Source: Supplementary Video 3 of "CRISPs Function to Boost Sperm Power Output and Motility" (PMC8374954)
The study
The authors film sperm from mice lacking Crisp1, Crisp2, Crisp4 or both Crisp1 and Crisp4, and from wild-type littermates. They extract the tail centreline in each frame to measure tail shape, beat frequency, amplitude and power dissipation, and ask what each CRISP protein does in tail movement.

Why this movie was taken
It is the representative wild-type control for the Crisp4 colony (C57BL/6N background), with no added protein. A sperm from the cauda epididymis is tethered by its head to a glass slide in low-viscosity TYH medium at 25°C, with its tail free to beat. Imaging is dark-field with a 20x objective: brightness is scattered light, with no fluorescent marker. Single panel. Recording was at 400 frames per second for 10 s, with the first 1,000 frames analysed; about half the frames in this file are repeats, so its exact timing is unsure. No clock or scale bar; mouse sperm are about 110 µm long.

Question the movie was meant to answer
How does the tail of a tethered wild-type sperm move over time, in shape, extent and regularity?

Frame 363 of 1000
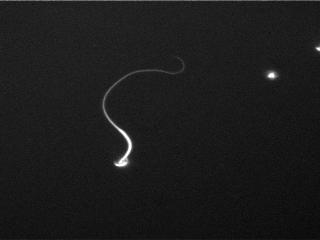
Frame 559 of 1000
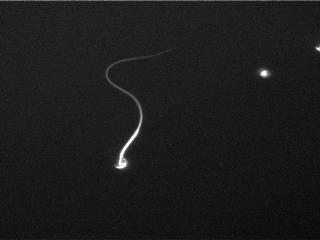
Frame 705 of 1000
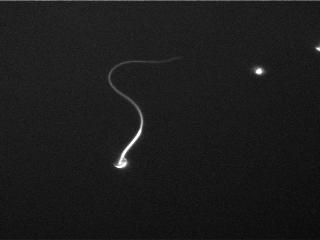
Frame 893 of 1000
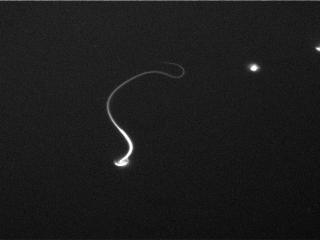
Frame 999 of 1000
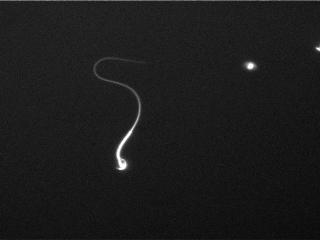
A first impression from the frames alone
The distal bend runs farther ahead of the basal bend in long beats, so the late slowing may be a real change in wave spacing. At nearly the same basal phase, the last distal bend has a different shape early and late. In frames 485 and 999 the proximal principal-piece bend peaks at almost the same place. By frame 999 the next bend reaches clearly farther to the short side and the end segment droops back toward the head; in frames 39, 229 and 485 it is level or hooked upward. Frames 827 and 913 show the droop too, and so does frame 115, just after the isolated long beat of frames 61-104. By eye, the sideways span between these two bends at frame 999 is roughly 1.4 times that at frame 485. A change in file timing cannot alter shape at a fixed basal phase. Real slowing of basal switching with bend travel speed roughly preserved would do so, because each bend travels farther before the next one starts. This would favour slower dynein switching at the base over slower sliding along the whole axoneme. It also qualifies the notes' claim that reach is unchanged.

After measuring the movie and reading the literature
Long sperm beats stretch only one half-stroke
In this one tethered mouse sperm the gap between successive tail bends is wider after a long half-stroke, at any time in the film, and most of the variation in beat length comes from one of the two half-strokes, a one-sidedness also seen in one other wild-type sperm but not in a Crisp4 knockout.

First, what is missing: which side of the head hook varies, the original 400 fps recordings, and any measure of dynein or load. No cause is shown here.

The reader saw the distal bend stand farther out late in the movie and proposed slower basal switching with preserved bend speed. I traced the tail in every kept frame and timed basal reversals, 26 beats in one cell.

The shape difference is real, smaller than stated and not specific to late frames. The named frames were 6.7 to 11.2 frames after reversal. Matched at 9 frames, the 485-to-999 ratio falls from 1.45 to 1.33, and 999 is the most extreme beat; the average late increase is 11%. Span follows the preceding basal half-stroke (rho 0.75) and nothing is left for time once that is removed. Node spacing behaves the same way in both other measurable sperm (2 of 2), though part of this is expected from elapsed time. Against it, curvature-peak spacing shows no clear relation at 9 or 13 frames.

One basal half-stroke has SD 2.8 frames and the other 0.9, with almost equal means, robust to site and threshold and to dropping the two longest. In long versions the tail does not slow; path scales with duration. That argues against uneven frame timing.

The reader's mechanism is half right. The front that ends the variable half travels at nearly constant speed; the front that begins it slows with the beat and reaches the distal tail at a time set by the next reversal. Spacing rises as period to the power 0.53, between constant speed and uniform slowing. A reversal that waits for a bend or load threshold on one side would fit, but is untested.

The asymmetry appears in 2 of 3 measurable sperm: this one and Video 1, both wild type, not the Crisp4 knockout (p=0.68). Three other movies could not be measured. In Video 1 the tail does slow in long half-strokes and the distal front is less far out 9 frames after reversal, so those details are not shared. This is no basis for a genotype effect or a rule; tethering may contribute.

The source paper's six figures, Supplementary Figure 3 and the text read give averages and shape cycles, not half-stroke timing. Phase-dependent noise and an area-period correlation are known in Chlamydomonas (PMC7616081), so this is a new case of a known kind.

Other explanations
1. Uneven file timing (under 5%). It would leave path per half-stroke fixed and lower apparent speed; here path scales with duration at unchanged speed. One jump and one repeat at frames 605-607 are isolated. The drifting particle gave no usable clock.

2. Phase mismatch of the chosen frames. Explains part of the reader's 1.4; the trend survives at three fixed offsets.

3. The base alone switches late while bends travel at unchanged speed (reader; about 15%). For: the D front is nearly constant in speed, and nodes are farther apart and the U front farther out at reversal (rho 0.91). Against: it predicts spacing slope 1 (found 0.53), and the U front slows with the beat.

4. Uniform slowing of all sliding (under 5%). Against: near-constant D-to-U half and unchanged tail speed in the U-to-D half.

5. Shared error: a noisy U time would link H and U-front lag with slope about 1. The D-to-U half uses the same U times yet has SD 0.9 and does not correlate with the following H (rho -0.13, p=0.52). Rejected as main cause.

6. Out-of-plane tilt or tether mechanics favouring one side (10-15%). Traced length stays 165-178 px, against large tilt; a tether effect was not tested.

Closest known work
Nearest: PMC7616081 (Wan and Goldstein 2014; opened by keyword). In Chlamydomonas, waveform noise depends on phase, peaking at power/recovery transitions; interbeat intervals fluctuate; per-beat area and period correlate strongly. Same: phase-dependent noise, and longer beats sweep more. Left as new: period variance split by half-stroke, in mouse sperm, with two fronts behaving differently.

PMC8159377 (Nandagiri 2021; opened by keyword): same tethered mouse sperm assay; noisy periodic motion, large variability in cycle times, asymmetric mean shape. No half-cycle timing in the passages read.

PMC12242449 (Geyer; opened by keyword): isolated Chlamydomonas axonemes; wavelength about equals length; frequency fluctuation within an axoneme very small. Compares conditions, not beats.

PMC10063217 (ARCH model; opened by keyword): switching at a curvature threshold; suggests different thresholds for the two bend directions. Model only.

PMC5680276 (tethered human sperm, second harmonic) and PMC10061002 (calaxin, asymmetric bends): abstracts only, not opened.

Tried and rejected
Particle drift as a clock: too noisy. Curvature-peak spacing: no significant relation at D+9 or D+13. Late-only effect: absent once H is accounted for. Constant tail speed as a general rule: fails in Video 1 (rho -0.74). A U front farther out at D+9 as a rule: not significant in the main movie (rho 0.33, p=0.10), reversed in Video 1, positive in Video 7. Half-stroke asymmetry in Video 7: absent (p=0.68); that movie also has repeated frames near 275-283. First tracer failed, replaced. Videos 4 and 10: distal tracing visibly wrong in some frames. Video 2: basal range only 20 degrees, crossings unreliable. Hook side: not resolved.

